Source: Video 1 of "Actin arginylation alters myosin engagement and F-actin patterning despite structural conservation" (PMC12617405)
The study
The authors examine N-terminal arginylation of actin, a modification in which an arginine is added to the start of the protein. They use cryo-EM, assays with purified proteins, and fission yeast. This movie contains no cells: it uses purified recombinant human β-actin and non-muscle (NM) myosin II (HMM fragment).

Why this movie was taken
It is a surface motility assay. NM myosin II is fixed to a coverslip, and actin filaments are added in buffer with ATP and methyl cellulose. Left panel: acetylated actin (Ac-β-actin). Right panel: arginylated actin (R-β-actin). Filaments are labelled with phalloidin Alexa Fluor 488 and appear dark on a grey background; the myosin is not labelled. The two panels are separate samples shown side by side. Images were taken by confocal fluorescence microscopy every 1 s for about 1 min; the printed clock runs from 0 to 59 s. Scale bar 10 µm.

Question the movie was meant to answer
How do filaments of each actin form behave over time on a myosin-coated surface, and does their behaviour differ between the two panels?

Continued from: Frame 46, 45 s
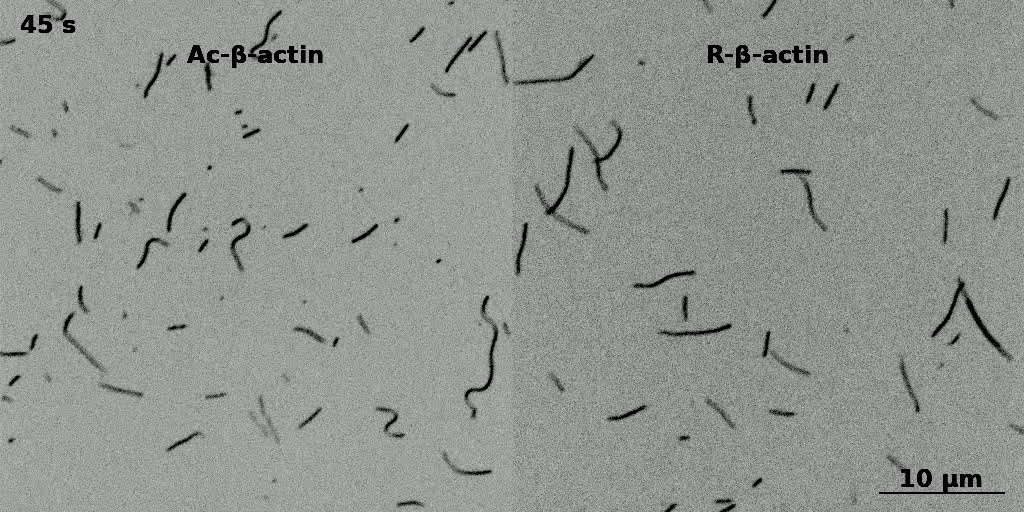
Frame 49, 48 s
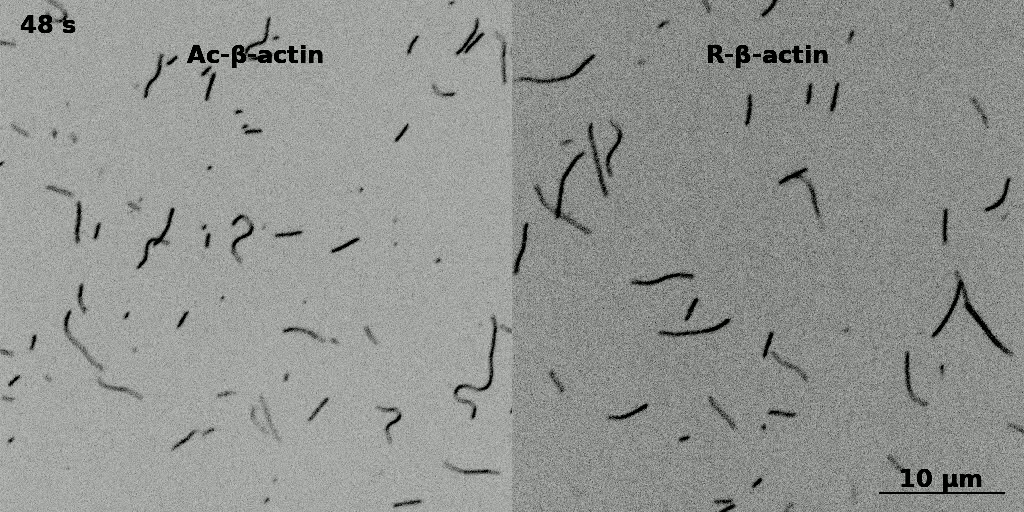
NM myosin II still drives acetylated actin along individual paths. One straight filament glides about 1.9 µm in 3 s (0.6 µm/s), and another runs about 1.6 µm until its front reaches and overlaps a bent neighbour, so crossing does not at once stop it. At the border, the zigzag filament's rear comes in by about 1.6 µm while its tip hardly moves, and the slack widens the loop behind that tip, as expected if heads keep pushing into a held front. A dim-ended filament arches, then shows a gap by 48 s; breakage at the bend is possible, but so is a second filament shifting or leaving focus. Engagement remains uneven: one short acetylated filament simply swivels.

Arginylated filaments flex and pivot in place; one straight filament becomes J-shaped and another hooks, with little net travel. A small one beside the converging pair is visible only briefly, at about 45 s, and is gone a second later, while the speck a little over 2 µm away has been there throughout; it is more likely a short visit from solution than a jump. This again suggests thermal motion with weak or local holding rather than sustained motor pulling.

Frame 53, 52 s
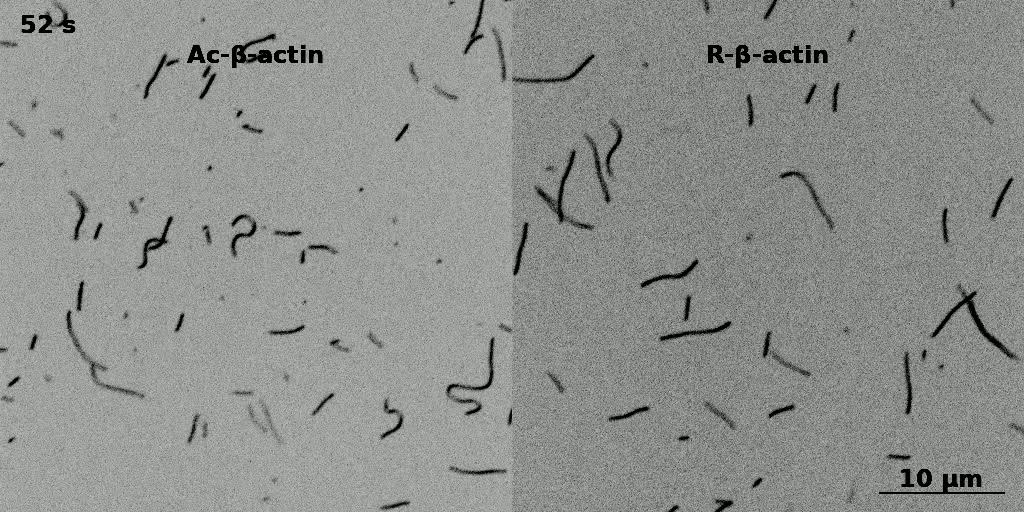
NM myosin II keeps translating acetylated actin while pushing slack into held filaments. A straight acetylated filament slides about 2 µm front-first in 4 s (0.5 µm/s), and a short one travels about 2.2 µm while dimming, perhaps as it lifts off the motors. The gapped filament's longer piece moves about 1 µm away from the other, so the two are now mechanically separate, whether by breakage or because they always were. The two main pieces of the former S also prove separate: from 49 s the upper one's free front and the lower one's rising end cross past each other, which supports a real parting at the kink. At the border, the zigzag filament's rear comes in by another 1.8 µm while its tip hardly moves, so the loop enlarges without breaking.

Arginylated filaments flex about their old positions: a J-shaped one straightens, a hooked one unbends, and a wavy one tilts upward, with little net travel. A faint filament and two short ones each appear for only a second, fitting brief visits from solution or from above focus. Filaments evidently reach the surface, but the newcomers are not captured, and those already held are not set running.

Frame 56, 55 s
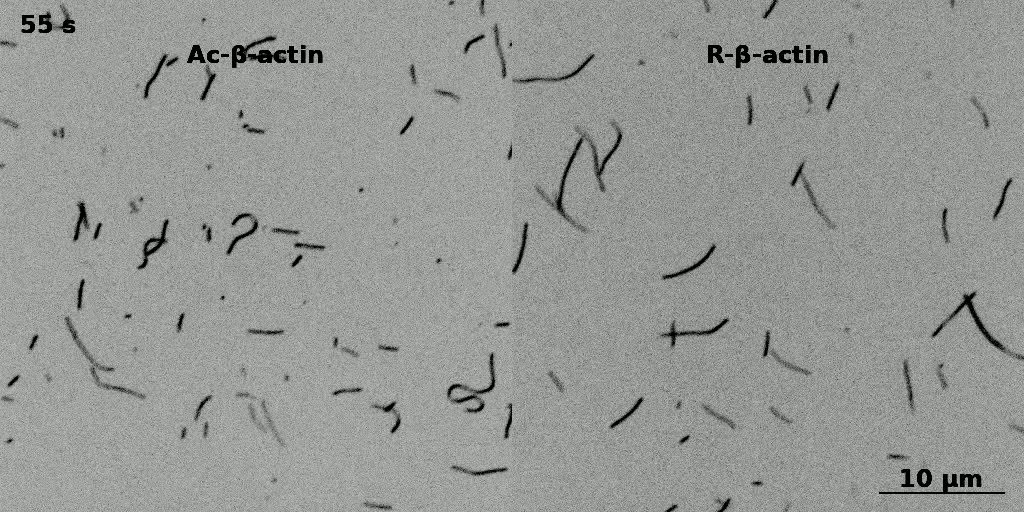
NM myosin II keeps transporting acetylated actin front-first. One filament turns its leading end, and after 3 s its rear lies where its front began, about 2 µm farther on (0.7 µm/s); a straight one glides about 1.6 µm another way. The border zigzag filament draws in another 1.2 µm of rear while its tip stays put, so the loop now closes against the filament itself, still without breaking.

Arginylated actin mostly swivels, with two exceptions. A short filament that had pivoted about one site since the movie began comes loose and drops 2.3 µm in 2 s, partly sideways to its axis, then stops across its longer neighbour. Its holding contact thus lasted about 50 s before releasing, and sideways motion once free argues for diffusion rather than a motor run. The wavy one unbends and advances 1.8 µm lengthwise, all one way but mostly in the last second; it has slid back and forth before, so diffusion is likely, although a brief motor pull remains possible. A hooked end now looks like a short filament turning against a dimmer long one, so some apparent bends in this sample may be overlapping filaments, though breakage would look similar.

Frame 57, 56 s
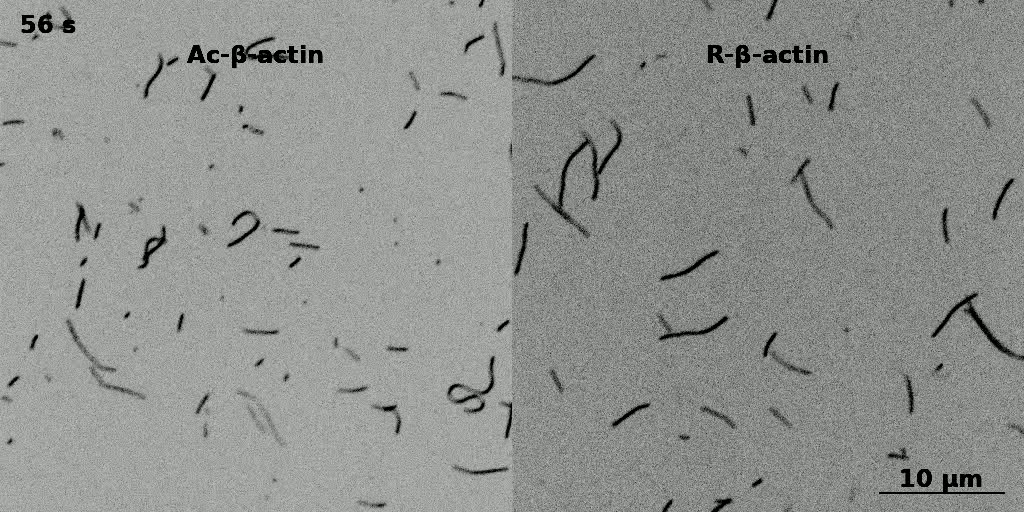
NM myosin II keeps stepping several acetylated filaments lengthwise within this single second. Two straight ones gain about 0.4 µm and two short ones about 0.5-0.7 µm, along different headings and in line with their earlier runs. The question-mark-shaped filament draws its rear up by roughly half a micrometre while its curled end barely shifts, so the hook narrows, probably because heads push into a held or slow front. The border loop's rear comes in only slightly, and the loop stays intact.

Arginylated filaments mostly change shape or angle. The short one that had stopped across its longer neighbour tilts, dims and shifts nearly 1 µm, partly sideways, so that stop was not a firm capture. A bowed filament relaxes into a shallow S and a long one arches more, both with their lower ends nearly in place. The short filament against a dimmer long one rotates and fades separately from it, strengthening the overlap explanation over breakage. All this fits thermal motion with weak or local holding, though one second cannot exclude brief motor contacts.

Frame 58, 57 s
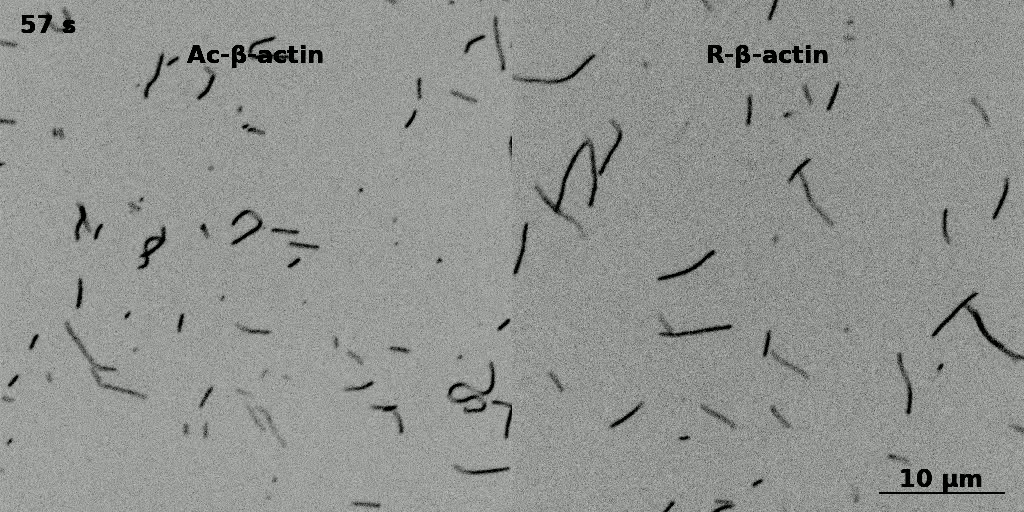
NM myosin II keeps moving acetylated filaments lengthwise. Several gain about 0.4-0.8 µm in this second along different headings, at the pace of their earlier runs. Two of them bend their leading ends as they advance, so the front is steering or meeting resistance while heads pull behind it. The question-mark-shaped filament again draws its rear up slightly around a nearly stationary curl, and the border loop stays intact without further tightening.

Arginylated filaments instead change curvature with little travel. The shallow S relaxes into a single arc while sliding only about 0.3 µm, and the wavy one below it straightens with one end almost fixed. A short filament swings upright beside its dim neighbour. Another gains nearly 2 µm of visible length, too fast for growth, so an out-of-focus segment probably settled toward the surface, though a second filament aligning with it would look similar. These are thermal bending and depth fluctuations, consistent with weak or local holding.

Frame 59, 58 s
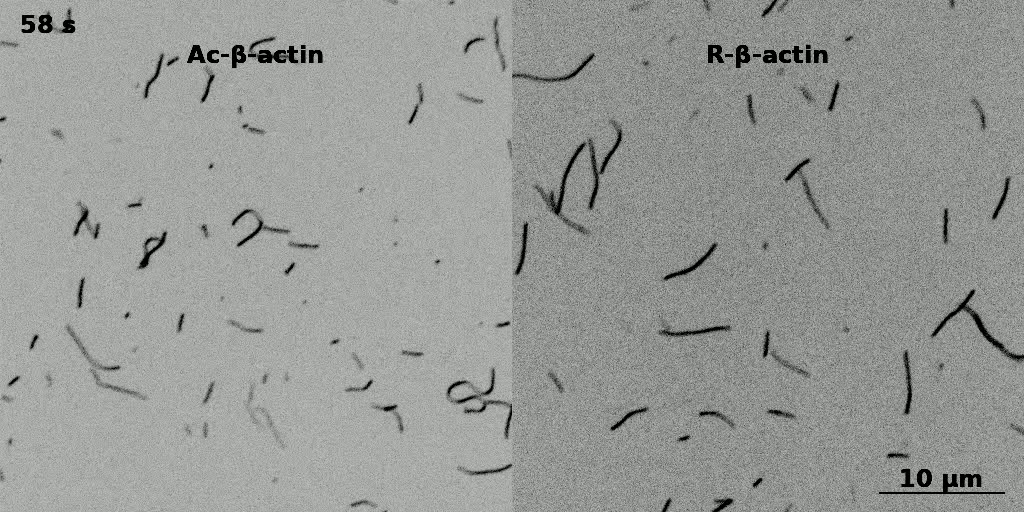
NM myosin II still drives acetylated filaments lengthwise, and their individual paths now bring them together. One straight filament, nearly still for the previous several seconds, starts up and slides about 0.7 µm until it reaches the question-mark-shaped one. Its parallel neighbour does the reverse: having glided about 2.5 µm from 50 to 56 s, it now stays put. Engagement thus switches on and off within single filaments, rather than simply marking good and bad ones. Two others close the gap between them by moving in opposite directions, and together could pass for one kinked filament. The question-mark filament draws in roughly another 0.4 µm of rear around a still curl. A smaller looped filament packs its tail into a tighter tangle, probably as heads push into a held part, and the border loop remains intact.

Arginylated filaments mostly straighten, bow or tilt. Several dim ones sharpen, probably by settling toward the surface, yet none begins an obvious run. The tall arch opens at its apex because it is two filaments, separate until their tips leaned together a few seconds ago, now parting again. One curved filament slides only about 0.5 µm, within the range of axial diffusion seen before.

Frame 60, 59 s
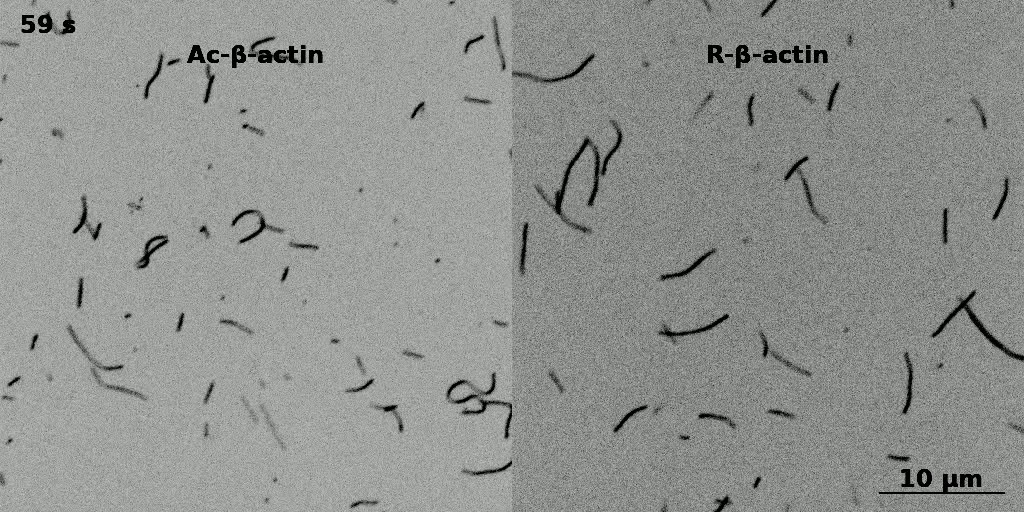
NM myosin II is still gliding acetylated actin as the movie ends. Several filaments gain about 0.4-0.7 µm lengthwise in this last second, on different headings. The straight one that reached the question-mark-shaped filament slides about 0.5 µm farther into it while its parallel neighbour barely moves. Of the two filaments that had closed on each other, one advances and the other is no longer distinct, probably overlapped or out of focus. The border loop persists.

Arginylated filaments bend without travelling: one bows as an end swings nearly 1 µm and the other stays put, and a faint filament appears, probably settling toward the surface. The two filaments forming the tall arch bring their tips together again, as thermally swinging neighbours can.

Across the minute, acetylated filaments made persistent runs near 0.5 µm/s, whereas 23 of 25 longer arginylated filaments present at the start still lie over a point that they have covered almost continuously; only 7 of 29 acetylated ones do. Most arginylated filaments were therefore held locally with their ends free to swing, and few diffused. Held acetylated filaments pile up slack within seconds, but these do not, so heads along their length apply little net force. This suggests that arginylation impairs productive myosin engagement, though the movie cannot say whether binding, cycling or lower motor activity in that sample is responsible, or what forms the lasting contacts.

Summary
ATP-driven, surface-bound NM myosin II pulls phalloidin-stabilised actin by cycling through attachment, stroke and release. Because actin is polar, many heads together should move each filament one way along its axis. Acetylated filaments did this by 8 s and until 59 s, mostly at 0.4-0.7 µm/s (0.27 µm/s was reported for phosphorylated NM IIA HMM elsewhere, PMC10480317). They ran on different headings, even sliding past each other at 41-45 s, which rules out common drift.

Engagement was uneven, and individual filaments stopped and started. Where a front was held, the rear kept arriving and the slack buckled, as in the border filament that became a zigzag by 30 s and a loop by 55 s. The large S-shaped filament crept front-first at about 0.2 µm/s until its front was held near 20 s. It then lost its upper arm at a sharp corner (35-40 s) and parted at its lower kink (43-44 s), probably through motor-driven breakage.

Most arginylated filaments swung and flexed about fixed points: 23 of 25 longer ones present at the start still lay over a continuously or nearly continuously covered point at 59 s, against 7 of 29 acetylated ones. A few others slid back and forth, jumped or came and went.

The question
Yes, behaviour differs. Acetylated filaments glide persistently front-first, though not all do; arginylated filaments swivel in place without comparable runs. The movie answers this clearly for these two fields. Comparing 0, 24, 38, 52 and 59 s shows acetylated filaments redistributed and looped, while most arginylated ones, including the converging pair, remain in place. The clearest acetylated runs are at 11-24 s and 41-45 s.

It answers the cause only partly. Lasting local contacts argue against arginylated actin merely diffusing, while free ends and the absence of accumulating buckles argue against productive pulling along the filament. Weak binding away from the contact, altered cycling, inactive heads or lower motor density in the separate sample are not distinguished. Brief motor pulls on arginylated actin, for example at 27-30 s or 52-55 s, cannot be excluded.

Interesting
1. Most arginylated filaments pivot about one place for a minute. One short filament did so for about 50 s, then came loose and drifted 2.3 µm partly sideways, so at least one such contact is reversible. High confidence in the pivots; low in their nature. Inactive heads can obstruct gliding in such assays (PMC6494787), and nonspecific surface sticking or a long-lived actin-myosin state are alternatives. Test: track pivots and residence times with and without myosin, at varied motor density and ATP, after removing inactive heads.

2. Acetylated filaments buckle, loop and probably break when fronts are held, so motors can load actin compressively without myosin filaments. Buckling breaks actin under bipolar myosin filaments too (PMC3545444). High confidence in buckling; moderate in breakage of the S-shaped filament, whose pieces later moved or crossed independently, though overlap elsewhere mimicked breaks. Test: image two-colour, sparsely labelled filaments faster, and vary the number of inactive heads.

3. Acetylated filaments switch engagement on and off: of two parallel neighbours, one glided about 2.5 µm at 50-56 s while the other stood still, and at 57-58 s their roles reversed. Temporary tethers, patchy motors or height changes could explain this; some dim filaments still glided, so depth alone is insufficient. High confidence in the switching, low in its cause. Test: label the myosin and map local density against speed and pauses.

